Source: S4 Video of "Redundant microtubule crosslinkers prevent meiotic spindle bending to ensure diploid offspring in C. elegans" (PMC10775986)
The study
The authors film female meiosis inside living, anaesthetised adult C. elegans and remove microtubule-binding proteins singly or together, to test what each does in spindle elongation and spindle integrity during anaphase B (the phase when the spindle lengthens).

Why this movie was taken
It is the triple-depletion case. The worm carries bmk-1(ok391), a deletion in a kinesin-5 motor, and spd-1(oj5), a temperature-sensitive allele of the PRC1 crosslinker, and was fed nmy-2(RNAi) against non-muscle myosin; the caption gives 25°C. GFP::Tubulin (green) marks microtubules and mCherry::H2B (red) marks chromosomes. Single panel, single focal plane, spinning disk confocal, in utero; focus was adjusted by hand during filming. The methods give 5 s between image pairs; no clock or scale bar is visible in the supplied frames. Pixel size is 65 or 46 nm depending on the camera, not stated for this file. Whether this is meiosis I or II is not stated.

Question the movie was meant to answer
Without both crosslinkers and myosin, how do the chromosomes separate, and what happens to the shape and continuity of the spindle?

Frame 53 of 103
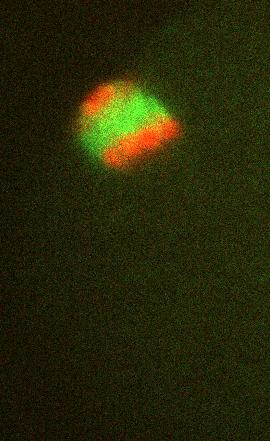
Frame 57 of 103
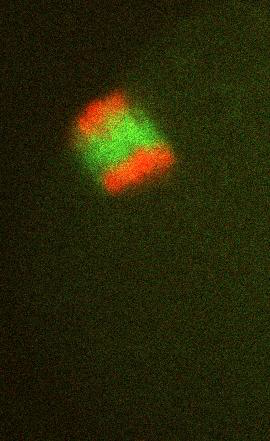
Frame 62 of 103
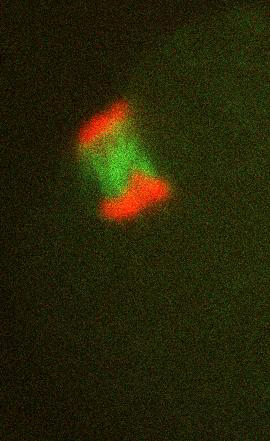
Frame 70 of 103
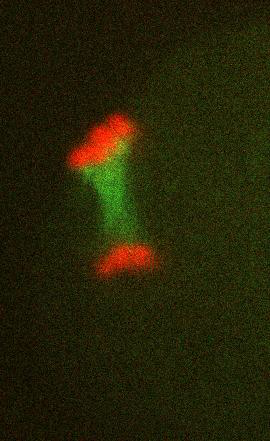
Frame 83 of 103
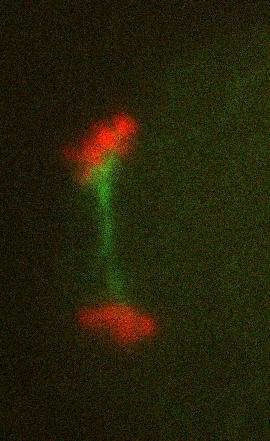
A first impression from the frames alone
During early anaphase B the spindle swings about 40° off its end-on stance, hinging at the outer chromosome set. Seen: by eye, the line joining the two H2B sets turns about 40° between frames 53 and 73, while the sets are moving apart. The inner plate turns with it and stays roughly across the strand. The outer plate keeps, within about 15°, the tilt it had when it lay against the ooplasm's edge. The plates go from nearly parallel (frames 56-59) to clearly angled (frames 73-82), and the strand leaves the outer plate obliquely. From frame 83 the axis swings back by roughly 15°. The notes describe only that later pivot. Inference: the joint between outer set and midzone is flexible, perhaps because the set is held at the cortex while the midzone lacks crosslinkers to keep it square to the plate. Since NMY-2 was targeted, strong cortical contraction is a less obvious cause, though depletion may be partial. Ooplasm flow, oocyte shape or uneven push could turn the inner set instead.

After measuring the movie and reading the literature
Dividing egg spindle swings around its outer end
In one worm egg lacking two filament-linking proteins and treated to reduce myosin, the stretching division spindle swings about 40 degrees while its outer chromosome set nearly keeps its tilt at the egg edge, but the three other movies measured, including the control, also swing, so no protein loss is shown to be the cause.

What is not shown comes first. No test here links this swing to the missing crosslinkers or to myosin: there is one triple spindle, no nmy-2(RNAi)-alone movie, no membrane marker and no depth information.

What is seen, in 1 of 1 triple spindle, is what the first reader described. At frames 53-59 the two chromosome plates are nearly parallel and the outer one lies along the ooplasm edge. The line joining the plates then turns from about 45 to 87 image degrees by frame 73. The outer plate ends only 5-10 degrees away from where it began, in the opposite sense, after a brief excursion of about 10 degrees at 57-59. The inner plate turns about 45 degrees with the axis. The plates open from 6-11 to about 60 degrees, and from frame 83 the axis swings partly back. Axis and outer plate hold across thresholds, and the turn is plain by eye. The inner plate is softer: it loses half its signal between 65 and 71, so its final angle may be partly projection. By 68 the axis had already turned about 32 degrees.

The outer plate follows the local ooplasm edge, which fits attachment to the cortex but does not prove it. The flexible-joint idea is weakened by the other movies. The axis swings in 3 of 3 measured. In the control the first 30 degrees pass over an outer plate that moves 7 degrees; after that both plates turn together. In bmk-1; klp-19 the axis swings about 40 degrees over a nearly steady outer plate. In bmk-1; spd-1 with myosin, outer-plate obliquity reaches 36-44 degrees, equal to the triple. Only the wide angle between plates stands out, against two movies where it could be measured.

What turns the inner end is undecided. The axis ends nearly parallel to the oocyte's left flank and the inner set nears that blurry edge, which would suit cortical pulling on both poles, the paper's proposal for bending. Ooplasm movement would suit it too, and my flow measurement failed.

The paper prints what appears to be this spindle in Fig 2E, where the angled plates are visible. The text calls triple spindles straight, and Figs 2 and 3 plot no angle. The nearest paper is therefore the source itself; another I opened describes rotation before anaphase. I rate this a real, unremarked instance of known reorientation, worth measuring in the paper's 11 triple spindles before giving it a mechanism.

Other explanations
1. Residual version of the bending the paper describes: the inner pole is drawn towards the near cortex, pivoting at the outer end. About 20%. For: the inner set approaches the left flank and the axis becomes parallel to it; the paper proposes pulling on both poles; in S2 a similar pivot comes before a U-bend. Against: the sets keep separating (48 to 175 px), the left edge is blurry, and the paper scores most triple spindles as broken rather than bent.
2. Passive: ooplasm movement or oocyte shape carries the inner end. About 15%. The outline moves and reshapes. The flow test was invalid, so this is not excluded.
3. Projection or focus artefact. About 5% for the whole effect, more for the final inner-plate angle. For: the inner H2B signal halves at 65-71. Against: about three quarters of the axis turn comes by 68, the outer plate keeps its signal, and sharpness is similar.
4. Stage drift or display. Very unlikely: translation cannot change relative angles, and under 0.3% of pixels are saturated.

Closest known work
- PMC10775986 (source, opened) is nearest: what appears to be the same spindle in Fig 2E; loss of crosslinkers allows bending, which nmy-2(RNAi) reduces. Left as new: only the measured pivot of a straight strand at the outer plate, in 1 spindle, which the text does not describe.
- PMC7571700 (opened by keyword): control C. elegans spindles rotate to perpendicular before anaphase, with the ring forming at the outer pole; it cites dynein-mediated cortical pulling. No late swing in the passages read.
- PMC10569601 (opened by keyword): cortical myosin and ring in meiosis I; no spindle-axis tilt in the passages returned.
- Vargas 2019 (spherical spindle shape and perpendicular orientation): my attempt to open it as PMC6826043 failed; known only from a citation in PMC7571700, so a lead.
- PMC10634869 and PMC8448345: search abstracts only, not the same event.

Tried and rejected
- My earlier claim that the triple has the largest outer-plate obliquity: withdrawn, since S2 reaches 36-44 deg at frames 64-74.
- My earlier claim that the fixed-outer swing is absent in the control: narrowed, since it is present for the control's first 30 deg.
- S5 is not a clean copy: its axis first turns the other way (37 to 22, frames 46-58) and its outer plate reads up to 145 at frame 56; its obliquity later reaches only 13-19 deg, like the control.
- Ooplasm flow by patch matching: synthetic shifts were recovered but real displacement stuck near zero or at the search limit while the outline moved, probably fixed-pattern noise; no conclusion.
- Strand slopes at 60-69: too noisy.
- S2 inner-plate angle: near-round set, split fails at 60-62.
- S3 and S9 not measured.
- Searches found no matching report, in a limited corpus.
- The first script failed on an import.

